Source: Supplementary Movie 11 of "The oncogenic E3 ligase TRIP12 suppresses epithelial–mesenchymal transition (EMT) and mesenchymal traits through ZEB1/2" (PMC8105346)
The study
The authors deplete TRIP12 in MCF10A, an immortalised human breast epithelial cell line, and test what this does to epithelial and mesenchymal traits, including cell movement, and whether the transcription factors ZEB1 and ZEB2 are involved.

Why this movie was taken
It is a wound-healing assay on cells stably expressing a TRIP12 shRNA (shTRIP12-2) and transfected with a control siRNA (siControl), the comparison for a matching movie with ZEB1/2 siRNA. A confluent layer in serum-free medium with additives was scratched with a pipette tip from top to bottom and imaged live at 10X, one image every 0.5 h until wound closure. Single panel, unstained greyscale cells. The coloured numbered circles and lines are tracks added afterwards with MTrackJ, one colour per track, fifteen cells tracked; they are not a fluorescent signal. No clock is printed. Scale bar 100 µm (bottom right).

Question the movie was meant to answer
How do these cells move after the scratch, individually and relative to the bulk of the cells, in direction, path and speed?

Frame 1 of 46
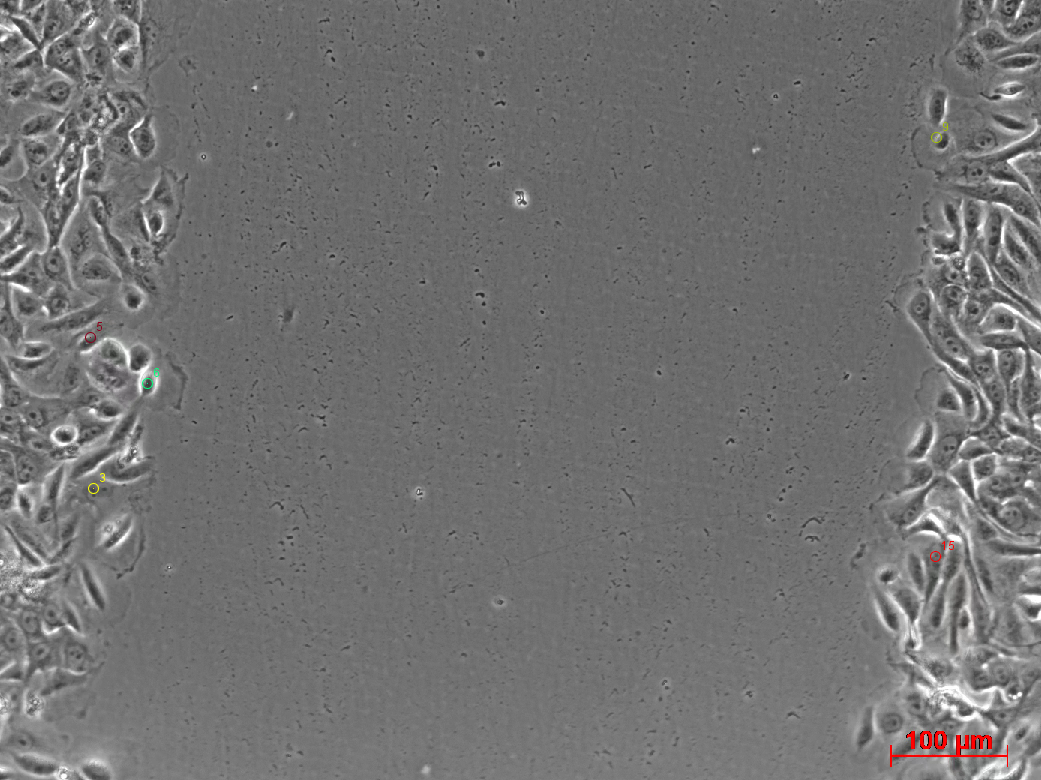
Two sheets of TRIP12-depleted MCF10A breast epithelial cells face each other across a scratch roughly 640 µm wide, and the cells along both margins are beginning to respond to their free edge. In a confluent epithelium, neighbours held by E-cadherin junctions restrain one another. Removing cells on one side lets Rac-driven actin assembly push lamellipodia into the open space, while new integrin adhesions give traction and followers are pulled along through the junctions. ZEB1 and ZEB2 repress E-cadherin and other epithelial genes, so if TRIP12 loss raises their activity, cells may move more independently. With control siRNA, any ZEB1/2 activity is left intact here, and the tracks will test whether cells advance as a sheet or break away on their own paths.

The margin cells are already polarised: thin, ruffle-edged lamellae fan out on their wound-facing side, with the thicker cell bodies behind, so spreading probably began between scratching and this image. The gap holds no spread cells, only residue and debris. Both sheets mix polygonal cells with slender spindles, some of them lying parallel to the wound. Those spindles fit a partly mesenchymal state, but MCF10A can also elongate at free edges, and one still image cannot separate shape from motility.

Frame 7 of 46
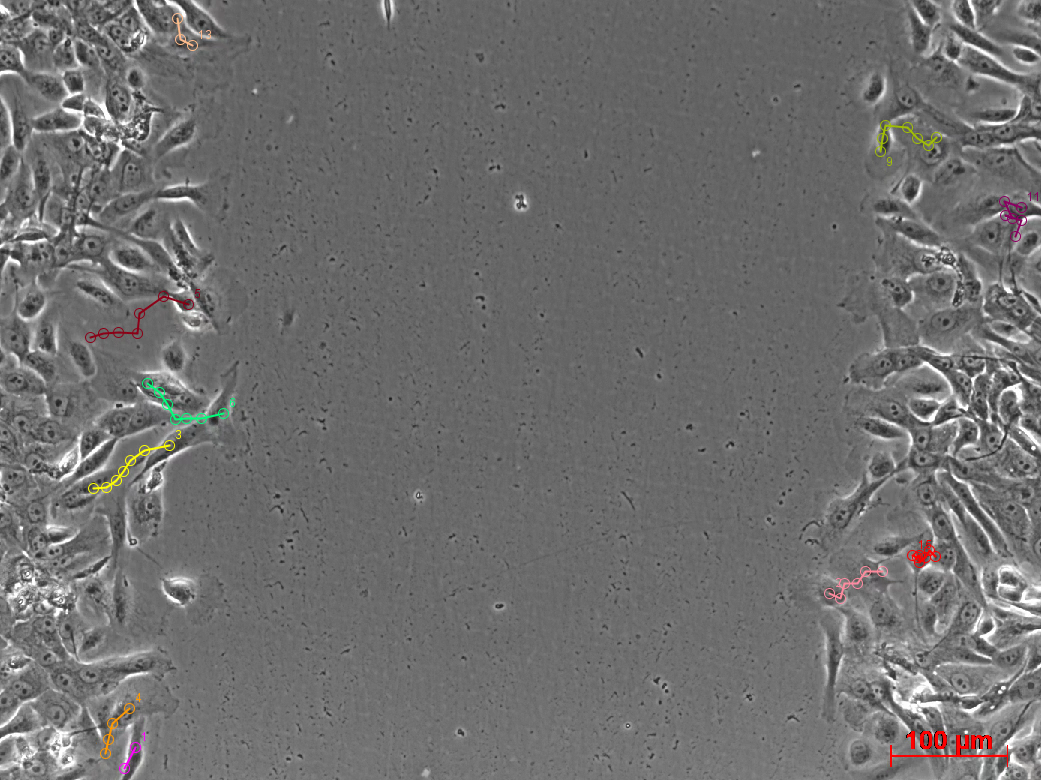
Over these three hours the TRIP12-depleted cells turn lamellar spreading into crawling: each margin advances roughly 50 µm, narrowing the gap to about 540 µm, but the cells within each sheet do not move at one pace. Cell 5, which began well behind the front, travels almost 90 µm and reaches the margin, so it outruns the bulk and must be changing neighbours. Cell 3 and cell 6, which starts at the margin just above it, cover 70-75 µm, fast and fairly direct. On the opposite side cell 2 crawls wound-ward, while cell 15 behind it, and the deeper cell 11, jitter in place. Cell 9 advances, then turns along the margin.

Followers are therefore not simply being towed, which suggests loose mechanical coupling. Junctions probably yield easily. ZEB-driven E-cadherin loss could contribute, but MCF10A cells lacking E-cadherin still keep cell-cell contact and close scratches more slowly (PMC4131020), so losing that one cadherin would not be enough; crowding could also trap the interior cells. One cell low on the left-hand margin now sits ahead of its neighbours, apparently separated, but whether thin contacts persist is unclear.

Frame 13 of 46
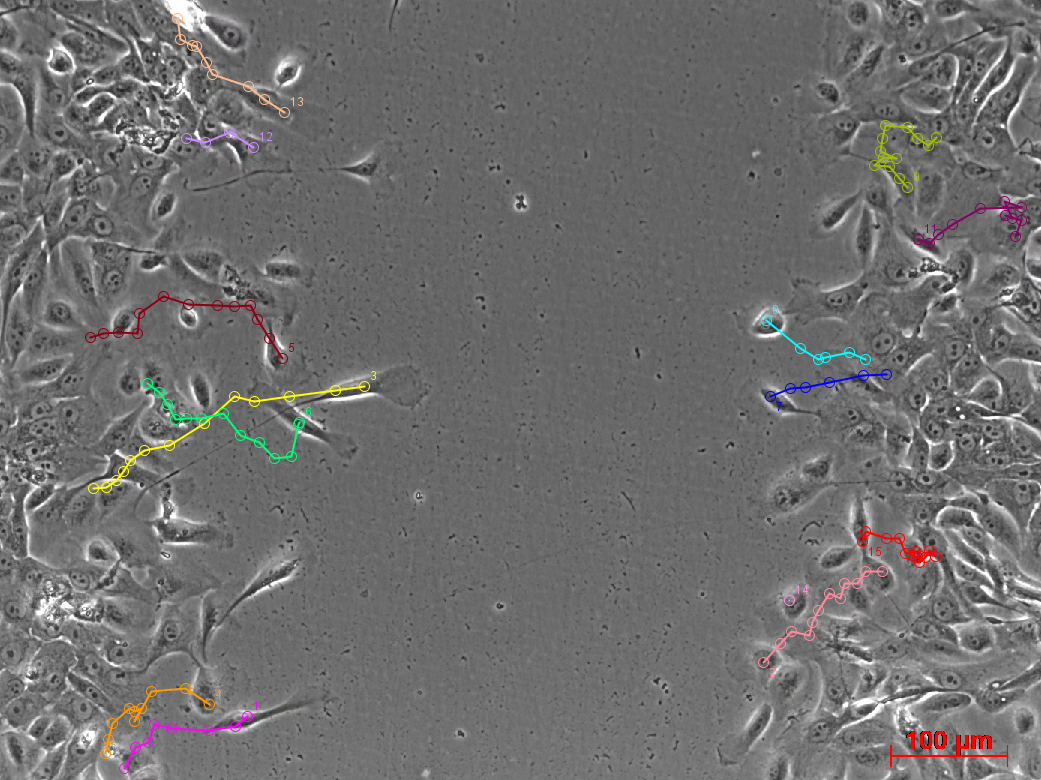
The TRIP12-depleted cells now scatter from the front, and migration becomes individual as well as faster. Cell 3 runs about 175 µm in three hours, nearly 1 µm/min and more than double its earlier pace. A broad lamella leads it and a thin tail stretches back toward the sheet, so its front advances faster than its rear adhesions release. Another untracked cell higher on the same side pulls out a tail over 100 µm long, which thins as the cell slows. Bare spaces open behind such leaders, so they are not dragging an intact sheet.

Direction is loosely held: cells 5 and 6 advance, then turn sharply along the wound, cell 9 doubles back, and neighbours 7 and 8 diverge as both advance. Cells 11 and 15 abandon their jitter and move about 90 and 45 µm, 11 wound-ward in a late run. They could always move, which favours temporary crowding or tethering over intrinsic immobility. Weak cell-cell adhesion probably permits this. Loss of E-cadherin alone does not cause an epithelial-mesenchymal transition in MCF10A (PMC4131020), so a broader change of state is more likely, and ZEB's part needs the matching knockdown.

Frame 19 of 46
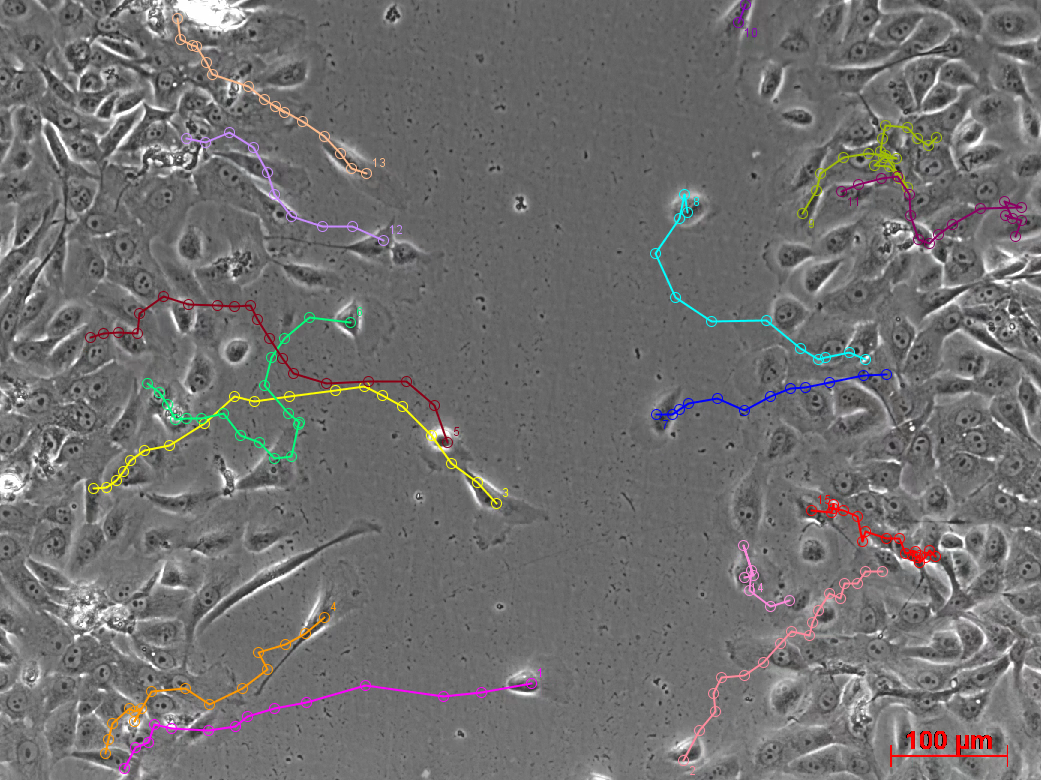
Rear release now appears to be one limit on how fast the TRIP12-depleted leaders run, though not the only one. Cell 1 already covers about 50 µm in half an hour while its thin tail still reaches back to cell 4. In the next half hour the tail disappears and the body moves about 65 µm, roughly 2 µm/min, then slows again, for nearly 250 µm overall. Actomyosin contraction probably pulls the rear in as its adhesions let go, but the front was pulling hard before that. An untracked spindle above cell 4 instead stretches to about 180 µm while its rear stays put, so its front outpaces a rear that does not release.

Away from neighbours, cell 1 keeps an almost straight course, but several others keep their speed and lose the heading that crowding behind would impose. Cells 3 and 5 veer along the wound, 6 loops back before advancing again, and 8 turns along it, then stalls. Cells 5 and 8 travel while rounded, without dividing, so this is probably weakly adherent crawling rather than mitosis. Cell 5 partly retraces cell 3's route, perhaps guided by its tail or deposited matrix. Cells 9 and 11 still meander within the slower bulk before moving wound-ward.

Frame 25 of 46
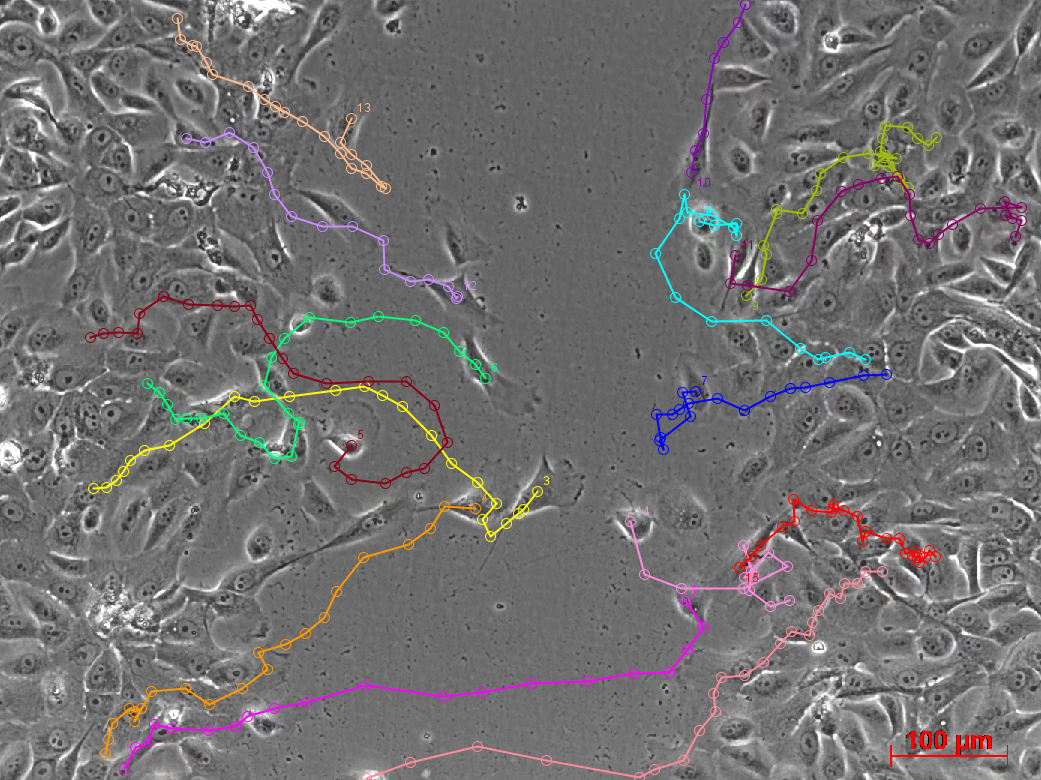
The TRIP12-depleted cells now mix across the wound as individuals rather than bringing two edges together. Cells 1 and 2 run in opposite directions: cell 1 crosses at about 1.3 µm/min, and cell 2, compact and rounded, covers roughly 230 µm in its last two hours, peaking near 2.7 µm/min, though it is still about 100 µm short of the far sheet. Both stay fairly straight in open space, where others loop. Probably their front–rear polarity (Rac in front, Rho-driven contraction behind) sustains itself without neighbours.

Cell 1 turns along the opposite margin as it nears it, which could be contact inhibition of locomotion, though the contact is unresolved. Other cells reverse with open wound ahead: 5 loops toward its own sheet, and 8 and 13 backtrack, so free space alone does not set direction.

Recruitment reaches deeper. Cells 9, 11 and 15 arrive at the front, 14 breaks out after lingering, and 10 runs along the margin. Cell 4 catches cell 3, but 3 had already turned, so that contact cannot explain its turn.

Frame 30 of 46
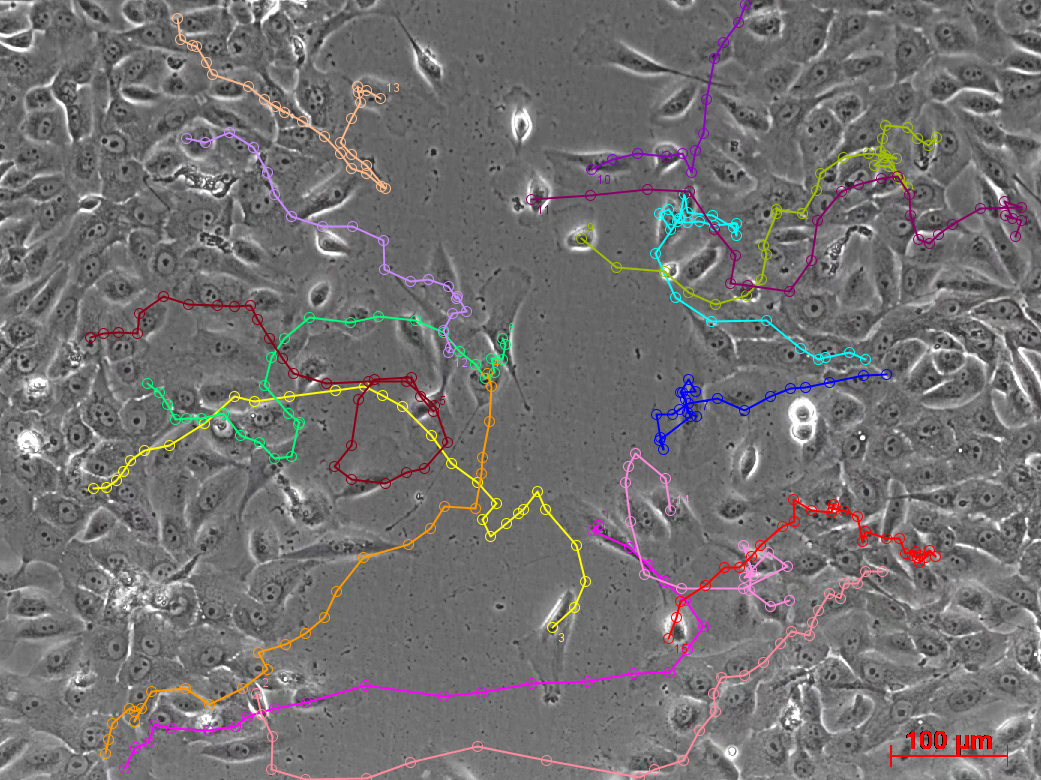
The TRIP12-depleted cells now alternate between breaking out and settling, and cells that share a margin make opposite choices. Cells 9 and 11, which once only jittered or meandered deep in the sheet, leave it on separate paths, compacting as they reach 1.3-1.7 µm/min. Cell 10 turns from the margin straight into the wound, whereas 7 and 8 stay put while 11 passes close by 8. High speed is thus a state cells enter and leave, probably as adhesion and contractility shift.

Contacts probably redirect movement. Cell 2 reaches the opposite sheet, slows and turns along it, while cell 1 leaves that margin and returns about 100 µm into the gap, as contact inhibition of locomotion predicts. But 4 runs up against 6 and stops there, with 12 close by, so contact can also hold cells, at least briefly; 6 had stalled earlier. Cell 5 circles back onto its own route.

Behind 7, a bright rounded pair suggests division.

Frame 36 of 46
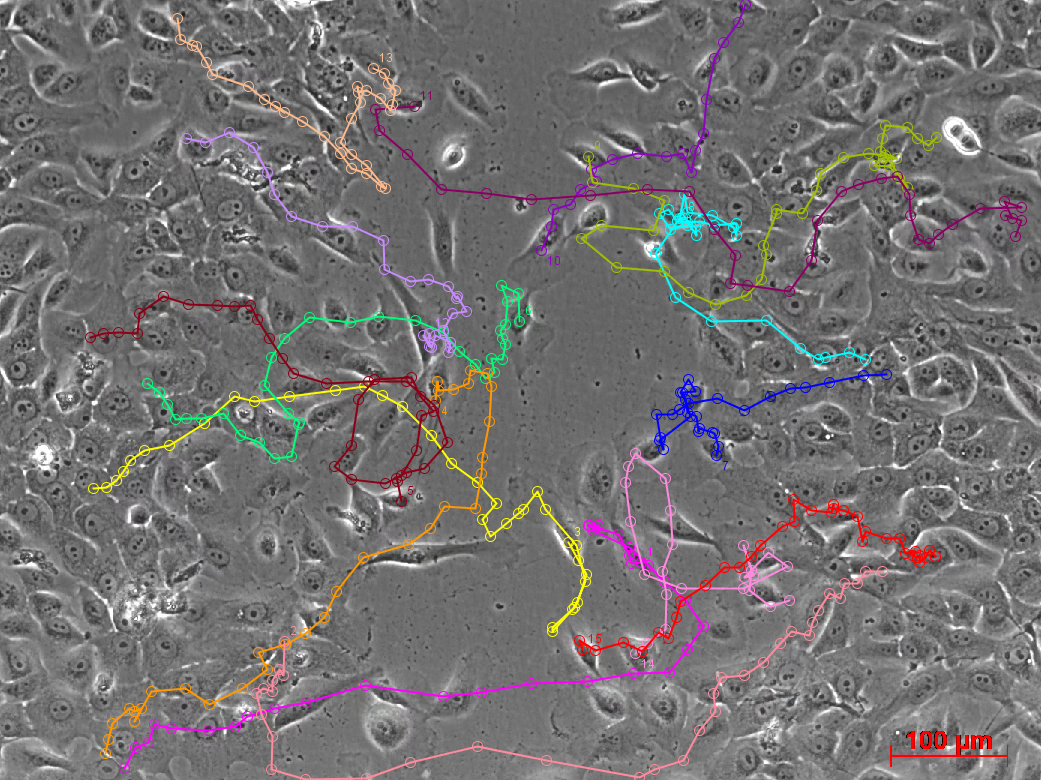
With less open space left, the TRIP12-depleted cells increasingly meet, part and reverse, so their fast motility now shuffles positions more than it advances a front. Cell 11 finishes crossing at a steady 1.3-1.4 µm/min, then slows beside cell 13 and turns partly back, the third crosser (after 1 and 2) to change course at the far sheet. Cell 6 extends a lamella toward cell 10's, then retreats once they are close. Both fit contact inhibition of locomotion, in which contact probably suppresses local Rac-driven protrusion, though actual touching is unresolved.

The contact between 4 and 6 gives way: 6 leaves and 4 drops back about 45 µm to lie against 12, which lingers, so these contacts are weak and their partners change.

Contact cannot explain everything: cell 9 doubles back to its own margin and then heads out again, cell 3 retraces its own route beside open space, and 5 begins a second circuit of its loop, perhaps following deposited matrix. Cell 15 advances while rounded, then flattens. Deep in the sheet, a new bright doublet suggests another division, but migration does most of the filling.

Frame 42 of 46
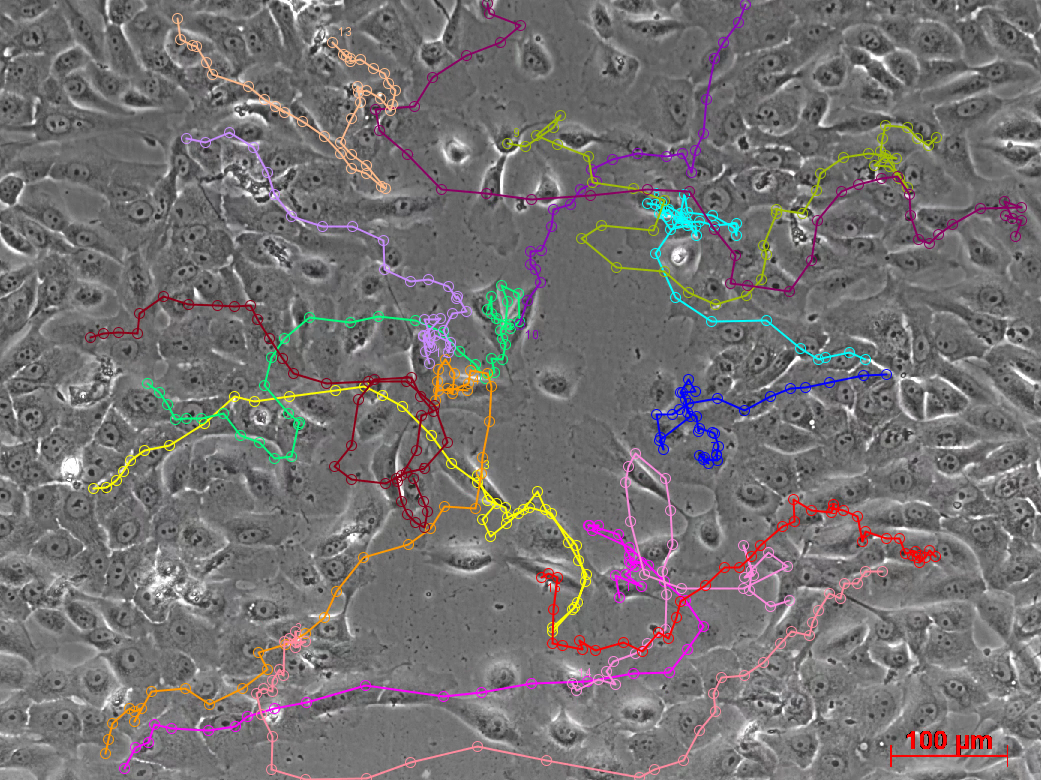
The TRIP12-depleted cells now fill the wound by bridging it irregularly: bodies and long processes split the remaining bare substrate into pockets instead of narrowing one even gap. Motility is uneven too. Cells 2, 4, 6, 7, 8 and 12 mostly shuffle locally, whereas 9 moves farther across and 11 turns obliquely along the wound and reaches the edge of the field. Crowding probably limits some cells, but not all.

Cell 3 retraces about 110 µm of its own path toward its sheet, strengthening the case for deposited matrix as a guide. Cell 15 rounds up and covers about 55 µm in an hour without dividing, then slows beside a long spindle. The spindle's leading process lies against cell 15 before the spindle shortens from roughly 170 to 70 µm. Contact may have triggered that contraction, or its end adhesions simply failed. Contact does not always repel: 10 moves in beside 6.

Cell 5 lingers beside its loop, so its second circuit was not completed. Two bright doublets within the sheet flatten, one within half an hour and the other within an hour, supporting division as a minor contributor.

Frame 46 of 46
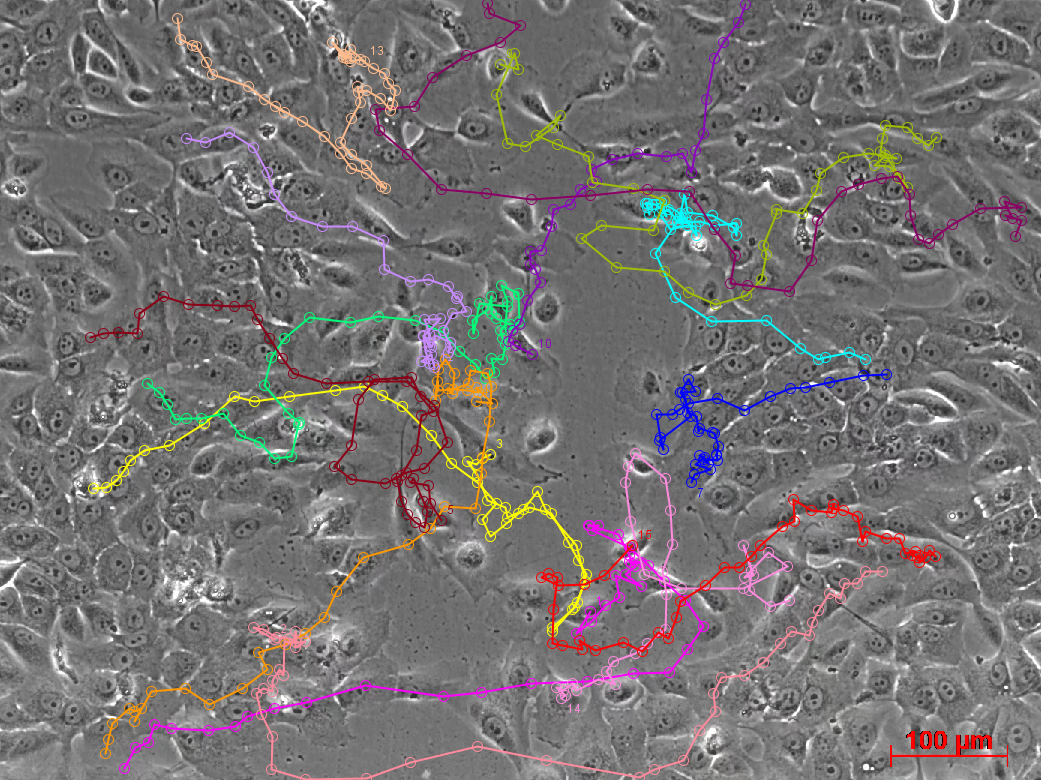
The TRIP12-depleted cells keep moving individually into the last frames, and bare substrate remains both as a central lane and in pockets, so fast cells have not produced efficient closure. Cell 15 compacts and turns back toward its original sheet, covering about 80 µm, while cell 2 moves some 30 µm deeper into the sheet it joined and then partly back, and cell 9 runs about 75 µm along the wound, then slows. Cells 4, 6, 8 and 12 mostly shuffle locally.

An untracked spindle in the gap stretches, loses its tail, rounds up and crosses about 90 µm toward the opposite margin. This again suggests that rear release, probably driven by actomyosin, frees a cell to move. A bright doublet in the sheet flattens within half an hour, consistent with division.

Overall, cells exchange neighbours, cross, reverse and pause, which points to weak cohesion and poorly shared direction. That fits a partly mesenchymal state, but assigning it to TRIP12 loss needs cells without the shRNA, and assigning it to ZEB1/2 needs the matching knockdown.

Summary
TRIP12-depleted MCF10A cells fill the scratch by crawling as loosely coupled individuals, with division a probable minor contributor. At 0 h, two dense sheets already extend lamellae into a gap of about 640 µm. By 3 h each margin has moved about 50 µm, but some followers outrun the bulk. By 6 h leaders break away, trailing tails and leaving bare substrate behind them. By 8 h cell 1 loses its tail during its fastest step, having already sped up while tethered. By 12 h cell 1 has crossed the wound and cell 2 is most of the way across in the other direction, while others loop or backtrack. From 14.5 to 17.5 h once-lingering interior cells break out and cell 11 crosses, whereas 7 and 8 settle: running is a state that cells enter and leave. From 20.5 to 22.5 h cells shuffle, retrace and bridge the gap, and bare pockets and a central lane remain at the end.

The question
Cells start broadly wound-ward, then turn, loop, reverse or cross (frames 13, 25, 36, 46). Paths range from nearly straight (cells 1 and 2 while crossing) to highly convoluted (5, 6, 8); net displacement is typically only about 0.4 of path length. Speed averages about 0.6 µm/min but is intermittent: bursts of 1-2.7 µm/min alternate with near-stationary jitter, against about 0.25-0.3 µm/min for the margins early on. Relative to the bulk, tracked cells outrun it, leave it and exchange neighbours.

The movie answers the descriptive question clearly for these fifteen cells, but only partly for the population: cells may have been chosen for their motility, and half-hour sampling misses short turns. It cannot by itself assign the behaviour to TRIP12 or ZEB1/2. In the matching ZEB1/2-knockdown movie, tracked cells stay with an advancing sheet, at about 0.3 µm/min and with net displacement near 0.8 of path length, and in a control-shRNA movie the cells also advance as sheets, which close. Both fit a ZEB1/2-dependent loss of cohesion, though each is one field with chosen tracks.

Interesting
Rear release may limit speed. Long tails can accompany slowing, and their loss coincides with or precedes jumps (frames 13-19, 42-46); several fast cells are compact. But cell 1 reached 1.7 µm/min with its tail still attached, so release is not the only limit. Fairly sure of the association, less of its cause. Image paxillin and myosin light chain at one-minute intervals, and cut tails by laser.

Cells may follow deposited trails. Cell 3 retraces about 110 µm of its path, and cell 5 re-enters its loop and partly follows cell 3 (cell 5 on 3's route in frames 15-19, the rest in frames 25-46). This could be guidance by laminin-332 or fibronectin, but chance is possible; low confidence. Compare retracing with simulated walks, stain matrix beneath tracks, and block the matching integrins.

Contact may redirect cells without holding them. Cells 1, 2 and 11 change course at the far sheet, yet 4 pauses against 6 and 10 moves in beside 6. This could reflect contact inhibition with weak, variable adhesion; E-cadherin loss alone would be a poor explanation, since MCF10A cells without it keep their contacts (PMC4131020). Moderately sure of the turns, unsure of contact. Image membrane and E-cadherin reporters in pairwise collisions, with and without ZEB1/2 knockdown.

